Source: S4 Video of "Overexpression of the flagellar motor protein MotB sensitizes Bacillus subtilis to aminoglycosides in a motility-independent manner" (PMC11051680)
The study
The authors delete or overexpress flagellar motor proteins in the bacterium Bacillus subtilis, and test how this affects susceptibility to antibiotics and swimming. MotA and MotB together form a proton-driven complex that turns the flagellum.

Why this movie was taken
It is one of four representative movies from the single-cell motility assay, one per strain. This strain lacks its own motB gene and overexpresses MotB from an introduced copy switched on by IPTG. Overnight culture was mixed with fresh LB medium (1 mM IPTG) in a small chamber between coverslips. Left: bright field view of the cells, no fluorescent marker. Right: the same field after automated analysis in TrackMate, showing detected cells (circles) and their trajectories (coloured lines; the paper does not say what the line colours mean). Images were recorded at 5 per second for 20 s with a 100× objective; the file repeats frames, with about 100 distinct ones. No clock is printed. Scale bar 10 µm.

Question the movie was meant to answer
How do individual cells of this strain move in liquid, and how fast and how far do they travel?

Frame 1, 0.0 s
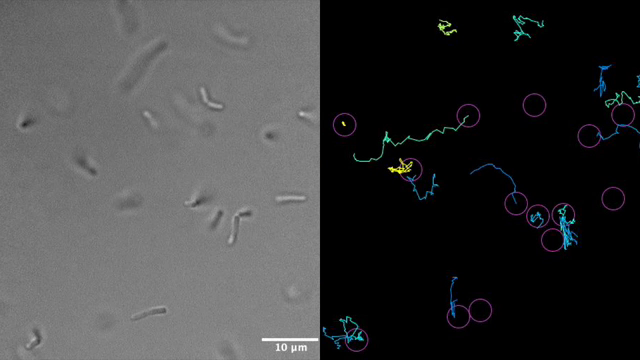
The system is a population of *Bacillus subtilis* rods in liquid, each normally driven by many flagella spread over its body. In each motor, MotA and MotB form the stator: MotB anchors it to the cell wall and carries the proton-binding site, and protons entering down the membrane gradient make MotA push on the rotor. In wild-type cells, known behaviour is that the helical filaments bundle to drive a run, and a change in rotation direction loosens the bundle so the cell tumbles and reorients. Here the only MotB comes from the IPTG-induced copy, so sustained swimming would point to working stators built with the cell's MotA. *B. subtilis* also has a sodium-driven stator, MotP–MotS, but in other work deleting motAB abolished motility even with it present (PMC7595845).

At this moment the cells are mostly single rods a few micrometres long; some bent pairs are probably sisters still joined after division. Blurred cells lie at other depths, so the population occupies a volume and cells can leave focus. Tracks already drawn in this first frame must include later positions, and they predict mixed behaviour: one cell advances roughly 20 µm along a winding path, another follows a smooth arc, several jitter within a few micrometres, and one hardly moves, perhaps stuck to glass. A single frame cannot separate propulsion from Brownian motion or drift.

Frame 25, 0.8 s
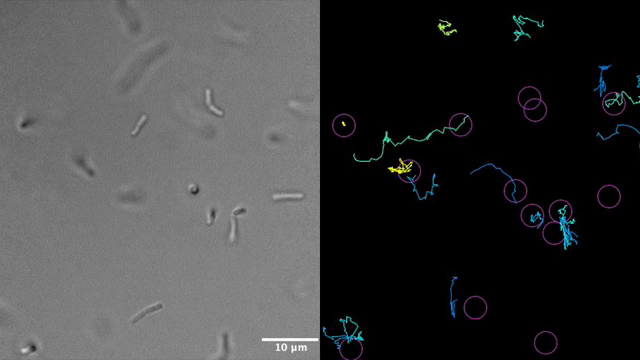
Over this first 0.8 s most cells tilt and creep, but two already move as far as a cell without working MotAB motors is likely to. The single rod left of the V-shaped pair foreshortens, then lies at roughly a right angle to its starting direction, so it has turned through the depth of the chamber, while its centre moves about 2.2 µm (near 3 µm/s). The rod above the bent pair tips until it is seen end-on, a small round profile, and its centre shifts a similar distance, partly because it is tipping. In the paper's recording of the motB-deletion strain, cells shift about 0.7 µm in this time and at most about 2.2 µm. A cell at the right margin shifts 2–3 µm while blurring out of focus.

Other suspended rods creep about 1 µm or less, several in a similar direction, which suggests slight drift. The immobile cell has not moved, consistent with attachment to glass. In another study, motile *B. subtilis* swam at about 16 µm/s at 28 °C (PMC9069135), but that is a poor yardstick here: in this paper's own wild-type recording no followed cell covers more than about 4.4 µm in 1 s. One short step cannot yet prove that MotB-containing stators are pushing.

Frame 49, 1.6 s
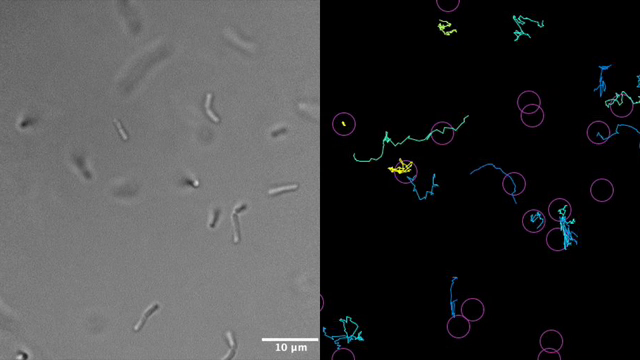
The population has now split clearly: one rod is probably powered, while most still look Brownian. The rod left of the V-shaped pair travels about 3.5 µm in 0.8 s, roughly 4 µm/s. Midway it foreshortens almost end-on, then flattens out leaning the opposite way. A passive rod this size should diffuse only about 1 µm in that time, and nearby cells move less and in differing directions, so drift is a poor explanation. This strengthens the case, left open earlier, that MotB-containing stators work in at least this cell. Its cartwheeling suggests, but does not show, flagella that fail to hold a stable bundle.

The former end-on rod tilts partly over and, like the long rod at right, shifts only about 1 µm. The lower rod steepens and shows a mid-length kink, probably the junction between sisters. Two cells sharpen as they enter the focal plane, and the presumed attached cell stays put.

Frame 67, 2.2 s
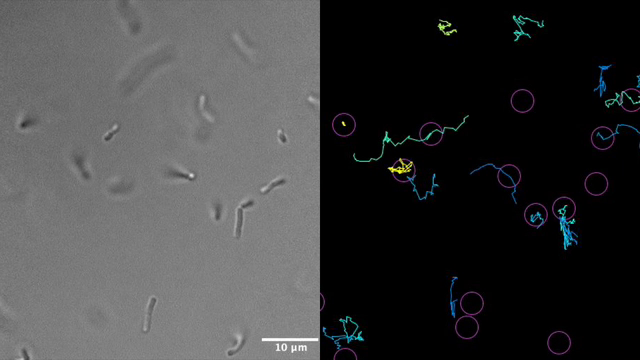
The most mobile cell, the rod left of the V-shaped pair, keeps advancing the same way, about 2 µm in 0.6 s (roughly 3 µm/s), while its body again swings end-on and emerges leaning the opposite way. Travel continues through the flip, so this looks more like repeated body rotation or wide wobble than a single run-ending tumble. Flagella turned by MotB-containing stators but poorly bundled could do this, though one cell cannot prove it.

The short rod at right swings through end-on too, yet moves only about 1 µm. The long rod there pivots and shifts nearly 2 µm, which is less clearly beyond diffusion. The lower pair now looks straight, so its earlier kink was flexible or is now seen edge-on. The attached cell stays put.

Detections switch between one and two per chain or long rod, so dense zigzags along a cell's length may overstate its real travel.

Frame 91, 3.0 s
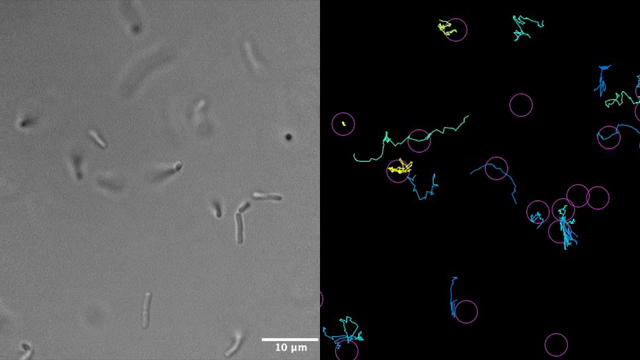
A second cell now looks powered, so propulsion is probably not unique to one rod. The rod near the centre, with one pole in focus and its body slanting through the depth, advances about 2.5 µm in 0.8 s (roughly 3 µm/s). It follows the smooth arc drawn for it while its body gradually turns. Passive diffusion would give about 1 µm, so working MotB-containing stators are the likelier cause, though the step is short.

The original mobile rod covers a similar distance, swings through a foreshortened view and comes out leaning the other way. Repeating this flip during steady travel supports wide wobble from poorly bundled flagella. A blurred rod shifts about 2 µm in a different direction, arguing against common drift, but the tracker misses it.

The long rod beside the bent pair mainly pivots, and the short rod to its upper right turns end-on, both compatible with Brownian motion. The attached cell stays put.

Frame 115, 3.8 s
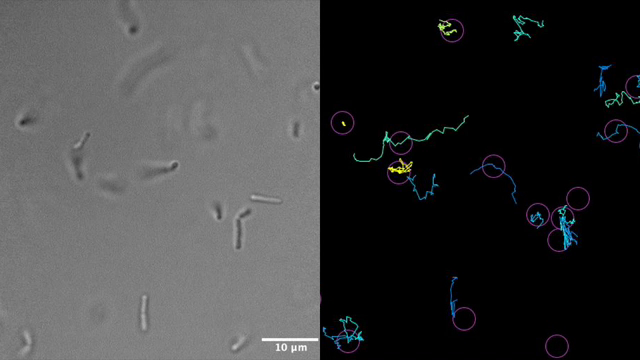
The original mobile rod keeps making net progress, but its motion now looks stop-and-go. It covers about 3 µm in 0.8 s (3–4 µm/s), with most of that at the start and end. In between it swings almost end-on and its centre advances only about 0.5 µm per 0.2 s, before it emerges leaning the other way. This qualifies the earlier picture of steady travel through each flip: thrust may have dropped briefly, or pointed along the depth, which the camera cannot see. It now overlaps a blurred cell, probably at another depth.

The central rod moves only about 0.6 µm, within diffusion, so its earlier advance was at best intermittent propulsion, and the case for a second powered cell weakens. The formerly end-on rod at right rolls flat and shifts about 2 µm along its track, suggestive but not decisive. The bent pair, long rod and lower rod creep by 1 µm or less in roughly the same direction, as slight drift would produce. The attached cell stays put.

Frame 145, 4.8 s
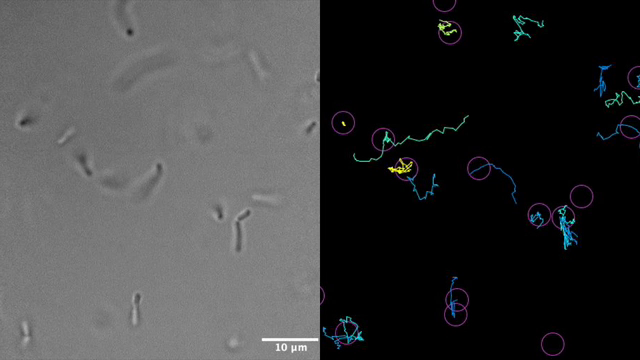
Three cells now advance in two opposing directions, so intermittent flagellar propulsion is probably not confined to one rod. The rod with one sharp pole resumes its arc, its tracked pole moving nearly 3 µm in 1 s against about 1 µm expected from diffusion. This restores some of the evidence lost during its pause, though part of the shift is its body swinging steeper. The short rod at far right tilts and moves a similar distance the other way, fastest at the end, so common drift cannot explain both.

The original mobile rod advances about 3 µm unevenly: it starts slowly, speeds up, swings through a wide angle within 0.2 s, then nearly stalls. Thrust without a stable flagellar bundle would fit. It briefly lines up end-to-end with the blurred rod, but they separate, so they were not a chain.

The long rod barely travels but sinks or rises out of focus. The lower pair shifts only about 1.4 µm, its mid-length junction visible again, and the attached cell stays put.

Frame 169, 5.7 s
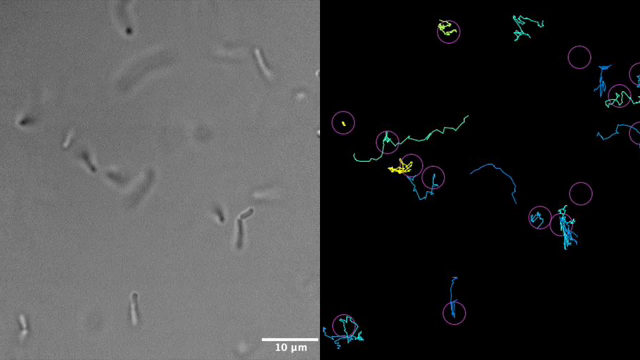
The original mobile rod has stalled, so propulsion in this cell comes in bouts. After averaging about 3 µm/s earlier, its centre shifts less than 1 µm in 0.9 s, within diffusion. Its end-over-end swings stop as well: the body foreshortens and then comes out somewhat more upright, but no longer reverses its lean. Stopping both together suggests that the earlier swinging came from flagellar torque, though whether stators dropped off or filaments stopped pushing cannot be seen.

The rod that had one sharp pole keeps swimming. Its body moves about 2.4 µm, roughly along its own long axis, with the sharp pole trailing. Its track ends because that pole blurs; the whole rod is still visible out of focus. The short rod at far right moves about 1.5–2 µm and passes largely out of the field. Near the lower right, a blurred cell jumps about 2 µm in 0.5 s, roughly opposite to the arc-following rod, then pauses, hinting at another brief push.

Two cells sharpen into focus at upper right. Bent and lower pairs merely jitter, and the attached cell stays put. Track lengths therefore partly reflect time in focus.

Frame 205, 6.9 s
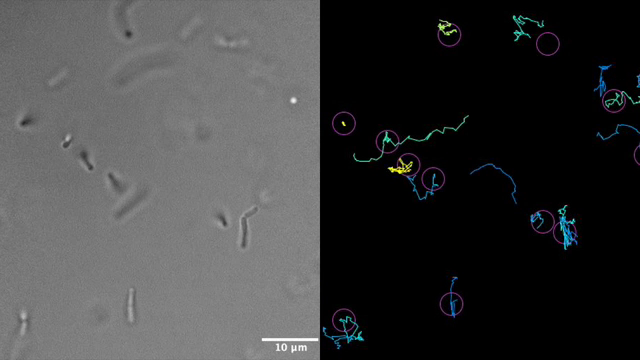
The arc-following rod is the clearest swimmer in this interval, although its track has ended. It travels about 3.3 µm in 1.2 s (near 3 µm/s) as a blurred long rod, moving along its own long axis with little turning, as flagella pushing a body lengthwise would produce. Passive cells should manage about 1 µm. It slides past a darker rod whose pole is just coming into focus.

The original mobile rod shows no net travel for another 1.2 s. It foreshortens toward end-on but does not reverse its lean, so its motors may be disengaged, or turning without useful thrust.

Propulsion probably continues at the right margin too. The short rod I described as leaving the field still has a detection there, and that detection advances about 4 µm (roughly 3 µm/s) in small steps in one direction. The body is largely hidden, so this rests mainly on the tracker.

Elsewhere, motion looks passive: the lower rod, bent pair and its neighbour move 1–1.5 µm or less, and the attached cell stays put. At upper right, a recently sharpened rod fades out of focus; its two-lobed neighbour sharpens and gains a detection. An untracked blurred rod near the attached cell shifts 2–3 µm, a possible push that the trajectories miss.

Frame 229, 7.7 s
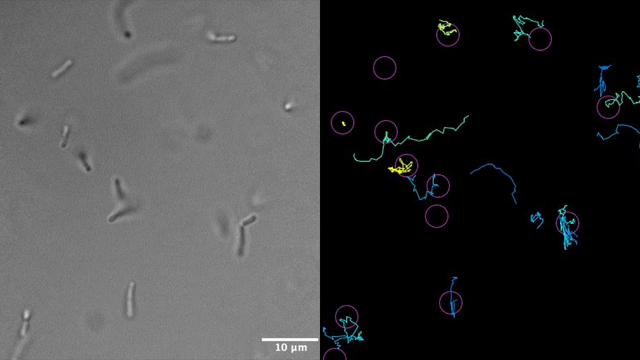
The arc-following rod keeps swimming but slows, covering about 1.8 µm in 0.8 s (near 2 µm/s, against about 1 µm expected from diffusion). It is the long blurred rod that now brings its leading pole into focus and meets its upper neighbour in projection, forming a Y. The two were separate before, so this is contact or overlap, not branching.

The original mobile rod tips from nearly end-on back toward lying flat, but its centre moves only about 1 µm in 0.8 s or less, within diffusion. Its stall has now lasted nearly 3 s, although the unused part of its track predicts one more advance.

Other cells mainly change depth and tilt. The upper-left rod and the two-lobed cell sharpen while shifting about 1.5–1.7 µm, borderline for passive motion, while the short rod beside the bent pair blurs and loses its detection. Because these changes are opposite and the attached cell looks unchanged, the cells themselves probably move through the depth. The bent pair flexes sharply at its junction, shifting about 1.4 µm. The right-margin detection disappears, so that possible run cannot be followed.

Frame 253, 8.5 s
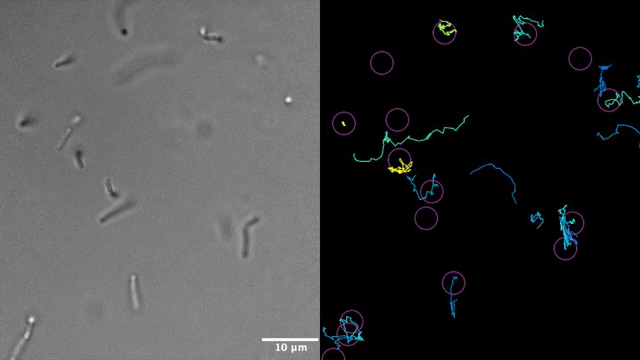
The population still shows no convincing propulsive run; its cells mostly turn, tilt and change depth, as passive rods would. The original mobile rod moves less than about 0.5 µm in 0.8 s, so its stall persists. At the end its detection jumps about 3 µm onto a bright neighbour sharpening beside its upper pole, and this is a change of target rather than a renewed push.

The lower rod likewise advances only about 1.2 µm, while its detection shifts more than 3 µm by moving from mid-body to one pole. The two-lobed cell at top shifts nearly 2 µm as it tilts, the largest real displacement but not clearly beyond diffusion. At right, a cell swings fully end-on, moving about 1.3 µm.

The two rods forming the Y now show a gap, supporting overlap or brief contact. The bent pair partly straightens, consistent with a flexible junction or rotation in depth. The attached cell stays put.

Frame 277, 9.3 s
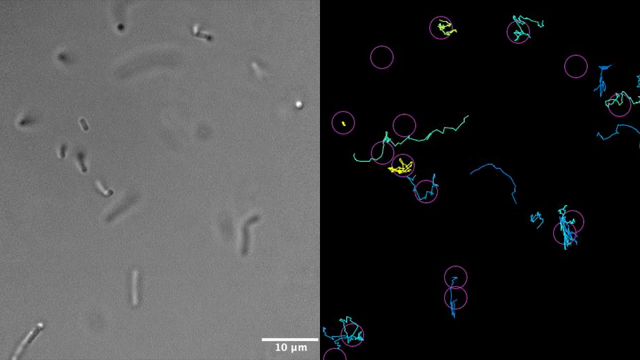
The original mobile rod has started moving again, ending the roughly 3 s stall. It advances about 2.5 µm in 0.8 s (near 3 µm/s, against about 1 µm expected from diffusion), while its body foreshortens toward end-on. Resuming at its earlier speed suggests that the pause reflected lost or badly directed thrust rather than permanent motor failure. Whether MotB-containing stators re-engaged or the filaments regrouped cannot be seen. The detection also returns to this cell.

Its bright neighbour separates from it and reverses contrast as it crosses the focal plane, moving about 1.5 µm in another direction, so the two were not a chain. The end-on cell at right keeps to one direction for about 2 µm, a possible second push with thrust partly along the depth.

The upper rod of the former Y swings obliquely with little travel, and its partner blurs and loses its detection. The bent pair barely moves; its 2–3 µm detection jump merely switches position along the body. The attached cell stays put.

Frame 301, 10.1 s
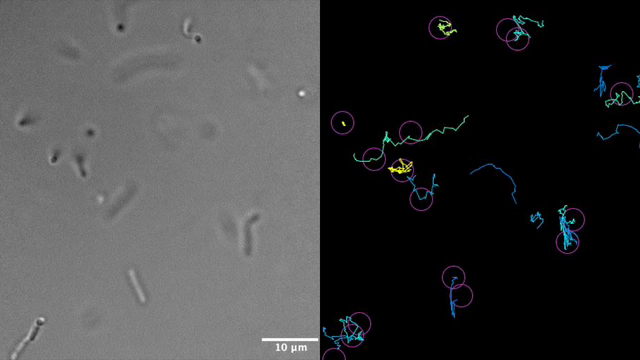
The original mobile rod is still pushing, so this is a renewed bout and not one isolated kick. It moves about 1.7 µm in 0.8 s (roughly 2 µm/s, slower than before) in small steps in the same direction. It foreshortens and lengthens again, but comes out leaning the same way as before, unlike the repeated reversals of its first bout. So travel in this cell does not require the end-over-end swinging.

The end-on cell at right covers another 2 µm or so while its neighbour, the bent pair, barely moves, so drift is unlikely. It travels sideways to its own long axis, though, whereas flagella pushing along the body should drive it through the depth; propulsion there remains uncertain.

Other cells mainly reorient. The small rod that separated from the original mobile rod turns end-on and moves about 1.8 µm away from it. The two-part rod below the dark wedge-shaped cell, a tilted rod that has stayed near the attached cell throughout, also turns end-on while fading from focus. The lower rod pivots by about 20°, and the two-lobed cell bends at its junction. The upper-left cell's 2 µm detection shift partly reflects its body swinging over before it blurs. The attached cell stays put.

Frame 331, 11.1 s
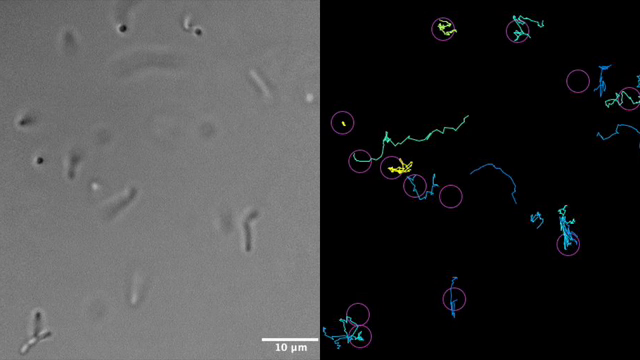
The original mobile rod keeps pushing, so its renewed bout has lasted almost 3 s. It travels about 3 µm in 1 s, slowly at first and faster at the end as it swings fully end-on. Some of that late gain may be the visible pole tipping over, but the net advance continues the same line, which fits thrust from MotB-containing stators on a wobbling body.

The small rod that separated from it moves about 2.4 µm the opposite way, now as a blurred end-on disc whose detection is lost, which argues against bulk flow. The foreshortened rod below the dark wedge-shaped cell shifts about 2.4 µm along its track, a possible weak push, though tilting could shift its bright pole. The end-on cell at right slows to about 1.6 µm and blurs.

In the lower-left chain, one arm swings out to form a three-armed shape. *B. subtilis* does not normally branch, so this is probably a hinged chain overlapping another cell. The lower rod pivots upright and defocuses, and the attached cell stays put.

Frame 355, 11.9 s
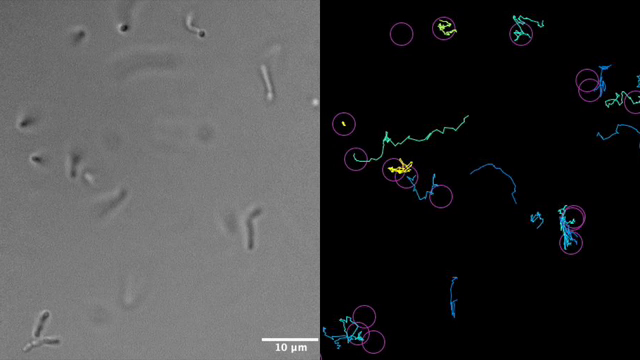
The original mobile rod pauses again, so its second bout seems to have lasted about 3 s. Its centre moves less than 1 µm in 0.8 s, within diffusion, as it tips from end-on to oblique. Weakened or misdirected flagellar thrust could explain this, although thrust along the depth would be hidden.

The small rod that separated from it keeps moving away as a blurred disc, about 2.3 µm in the same direction as before. Holding one direction for nearly 2 s suggests propulsion, though the tracker no longer follows it and an end-on view hides its axis.

The small rod beside the dark wedge-shaped cell continues in its earlier direction for about 2 µm, but tilting still affects its apparent position. The long rod below it shifts about 1.8 µm while the upper-left cell moves nearly 2 µm the opposite way and turns toward end-on, so uniform flow does not explain both.

At lower left, the upright rod now shows a gap from the straightening chain, supporting overlap rather than branching. The bent pair barely moves; its extra detections do not mean new cells. The attached cell stays put.

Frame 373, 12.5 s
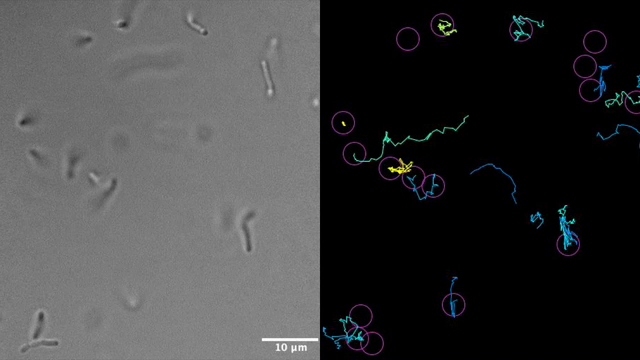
No cell makes a convincing run in this interval, and the pushes suspected earlier have mostly faded. The original mobile rod flattens out from a steeper tilt but moves only about 1 µm in 0.6 s, within diffusion, so its second pause has lasted about 1.4 s. It is already near the end of its drawn track, so its tracked propulsion is probably over; the track cannot show whether its motors have stopped.

The small rod beside the dark wedge-shaped cell shifts about 1 µm within the first 0.2 s as it tilts, then stalls, which weakens the case for a sustained push. The long rod below it swings steeper and shifts about 2 µm, mostly at the start, so rotation could explain part of that step. The two now nearly meet in projection.

Elsewhere, cells mainly reorient: the two-lobed cell straightens, and the lower rod regains a detection as one pole sharpens. The bent pair and attached cell barely move.

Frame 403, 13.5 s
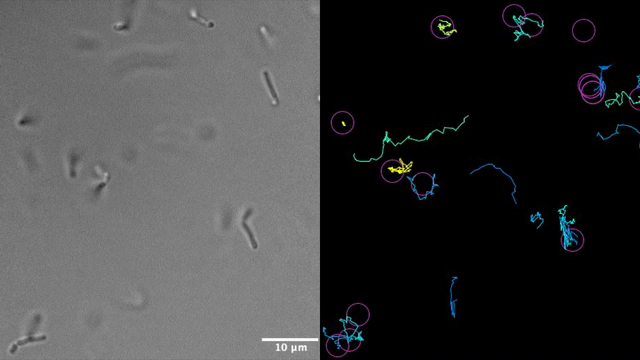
Several cells shift 2–3 µm in 1 s, suggesting brief weak pushes rather than fast swimming. The largest shift is in the blurred disc, the small rod that separated from the original mobile rod: it moves about 3 µm in the direction it has kept since 10 s. The lower-left chain moves about 2 µm in small steps along its own axis, mostly after 12.9 s, while the upright rod beside it shifts about half as far and blurs. The long rod at upper right slides the opposite way and reverses contrast as it crosses the focal plane. Passive rods diffuse most easily lengthwise, so these two do not prove that MotB-containing stators are working, but the opposing directions argue against common drift. The long rod's upper neighbour moves about 2 µm away from it, mainly in the last 0.4 s while tilting.

The original mobile rod blurs and loses its detection after little net travel; its faint body stays nearby, so it has stopped moving far.

Beside the dark wedge-shaped cell, the small and long rods now overlap and share one detection; this is crossing or contact, not fusion. The bent pair mainly swings its lower arm, and the attached cell stays put.

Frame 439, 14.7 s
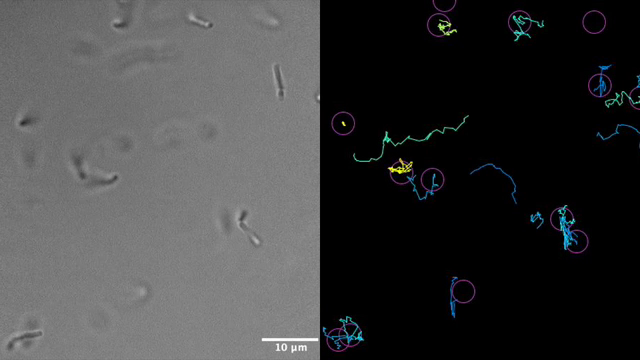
The long rod's upper neighbour makes the clearest push: it keeps moving away in the direction noted earlier, by about 2.5 µm. Most of that comes in the first 0.6 s, and it moves roughly along its own long axis with its sharp pole leading, as flagellar thrust would drive it; then it slows and blurs. Since 12 s its body has covered about 5 µm in 2 s, more than any followed cell of the motB-deletion strain in the paper's recording (at most about 3.4 µm in 2 s). Thrust from MotB-containing stators is therefore likely, though the bout is short. The long rod itself hardly moves at first, then turns upright and shifts about 1.5–2 µm near the end, only modestly beyond passive motion.

The blurred disc near the dark wedge-shaped cell stops moving outward and starts back along its path.

The overlapping small and long rods rotate into one nearly flat outline, whose end meets the wedge-shaped cell in projection. One rod may lie behind the other, so this does not show joining or fusion. The bent pair's lower arm reverses contrast while its upper arm stays dark, as expected if its two cells tilt to different depths about a flexible junction. The upright rod at lower left fades from focus, its chain barely moves, and the attached cell stays put.

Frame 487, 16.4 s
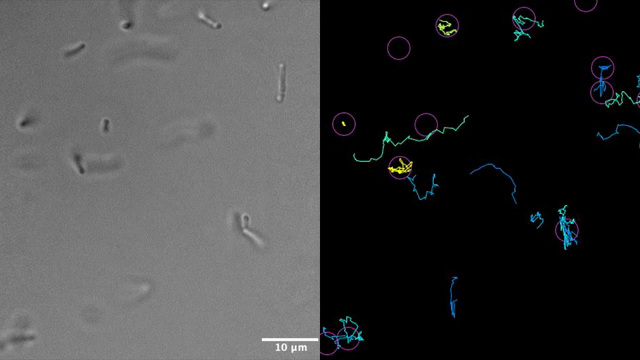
Propulsion probably persists in two slowly moving cells. The clearest is a small blurred rod above the dark wedge-shaped cell: it sharpens while travelling about 4–5 µm in 1.7 s (near 3 µm/s), faster before 15.3 s and then slower in the same direction. In the motB-deletion recording no followed cell covers more than about 3 µm in that time, and the wedge-shaped cell barely shifts, so thrust from MotB-containing stators is likely. It is the small rod that separated from the original mobile rod near 9 s: it drifted outward as a blurred disc, and has now turned back over much of that path. The wild-type recording of this assay shows bouts of similar speed, so slowness alone does not mark this strain as defective.

The long rod's upper neighbour keeps moving away, by about 3 µm, reaching the field edge as it tips toward end-on, though the final jump is partly tilt.

At upper left, a rod enters focus and swings rapidly through horizontal, yet travels only about 2 µm, so rotation alone does not imply propulsion. The flat outline and lower-left chain blur. A dark rod beside the bent pair comes into focus and moves up against its upper arm, while the pair flexes. The attached cell stays put.

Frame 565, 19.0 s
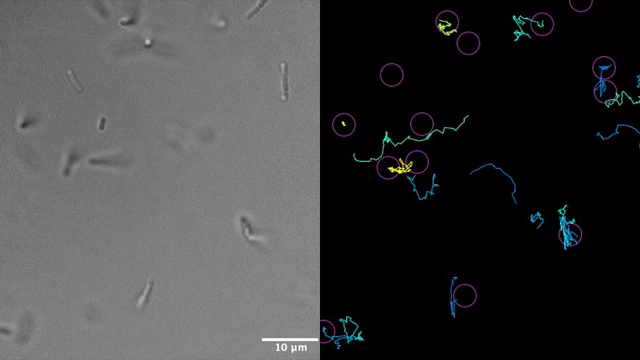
Flagellar thrust is probably acting in the upper-left rod, which earlier turned with little travel. It moves about 5 µm in 2.6 s (near 2 µm/s, against just under 2 µm expected from diffusion), faster at first, while its body swings from one slant through horizontal to the opposite one. Nearby cells do not share this displacement. It is detected but has no drawn trajectory, so the tracks miss some movement.

The small rod above the dark wedge-shaped cell stops advancing: it turns end-on, flattens again and wanders within about 2 µm, so its bout has paused. A bright pole near the top shifts about 3.5 µm in 1.6 s, but tilting could explain part of that.

Elsewhere, cells mainly reorient. The lower rod tips from end-on to nearly flat, its centre moving little. A gap opens between the wedge-shaped cell and the flat outline, confirming overlap rather than joining. The attached cell stays put. Overall, propulsion looks slow and intermittent.

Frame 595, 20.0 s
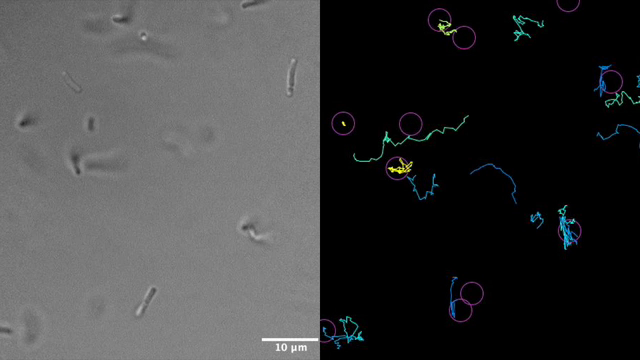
Thrust may have returned briefly in the small rod above the dark wedge-shaped cell. It pivots with almost no travel at first, then moves in small, same-direction steps, about 2 µm in 1 s against about 1 µm expected from diffusion. The wedge-shaped cell swings over the opposite way, which argues against flow. The small rod moves sideways to its visible axis, however, so propulsion is only possible.

The upper-left rod shifts under 1 µm as it fades from focus, so its push has stopped. At top, a blurred rod passes through end-on while moving 2–3 µm, partly by tilting. The long rod at right briefly kinks at a probable sister-cell junction and shifts about 1.5 µm. The attached cell stays put.

Over the 20 s, MotB-containing stators probably give a few cells bouts of 2–4 µm/s, at most roughly 20 µm in total. Most cells look passive, but some tracks end when cells defocus.

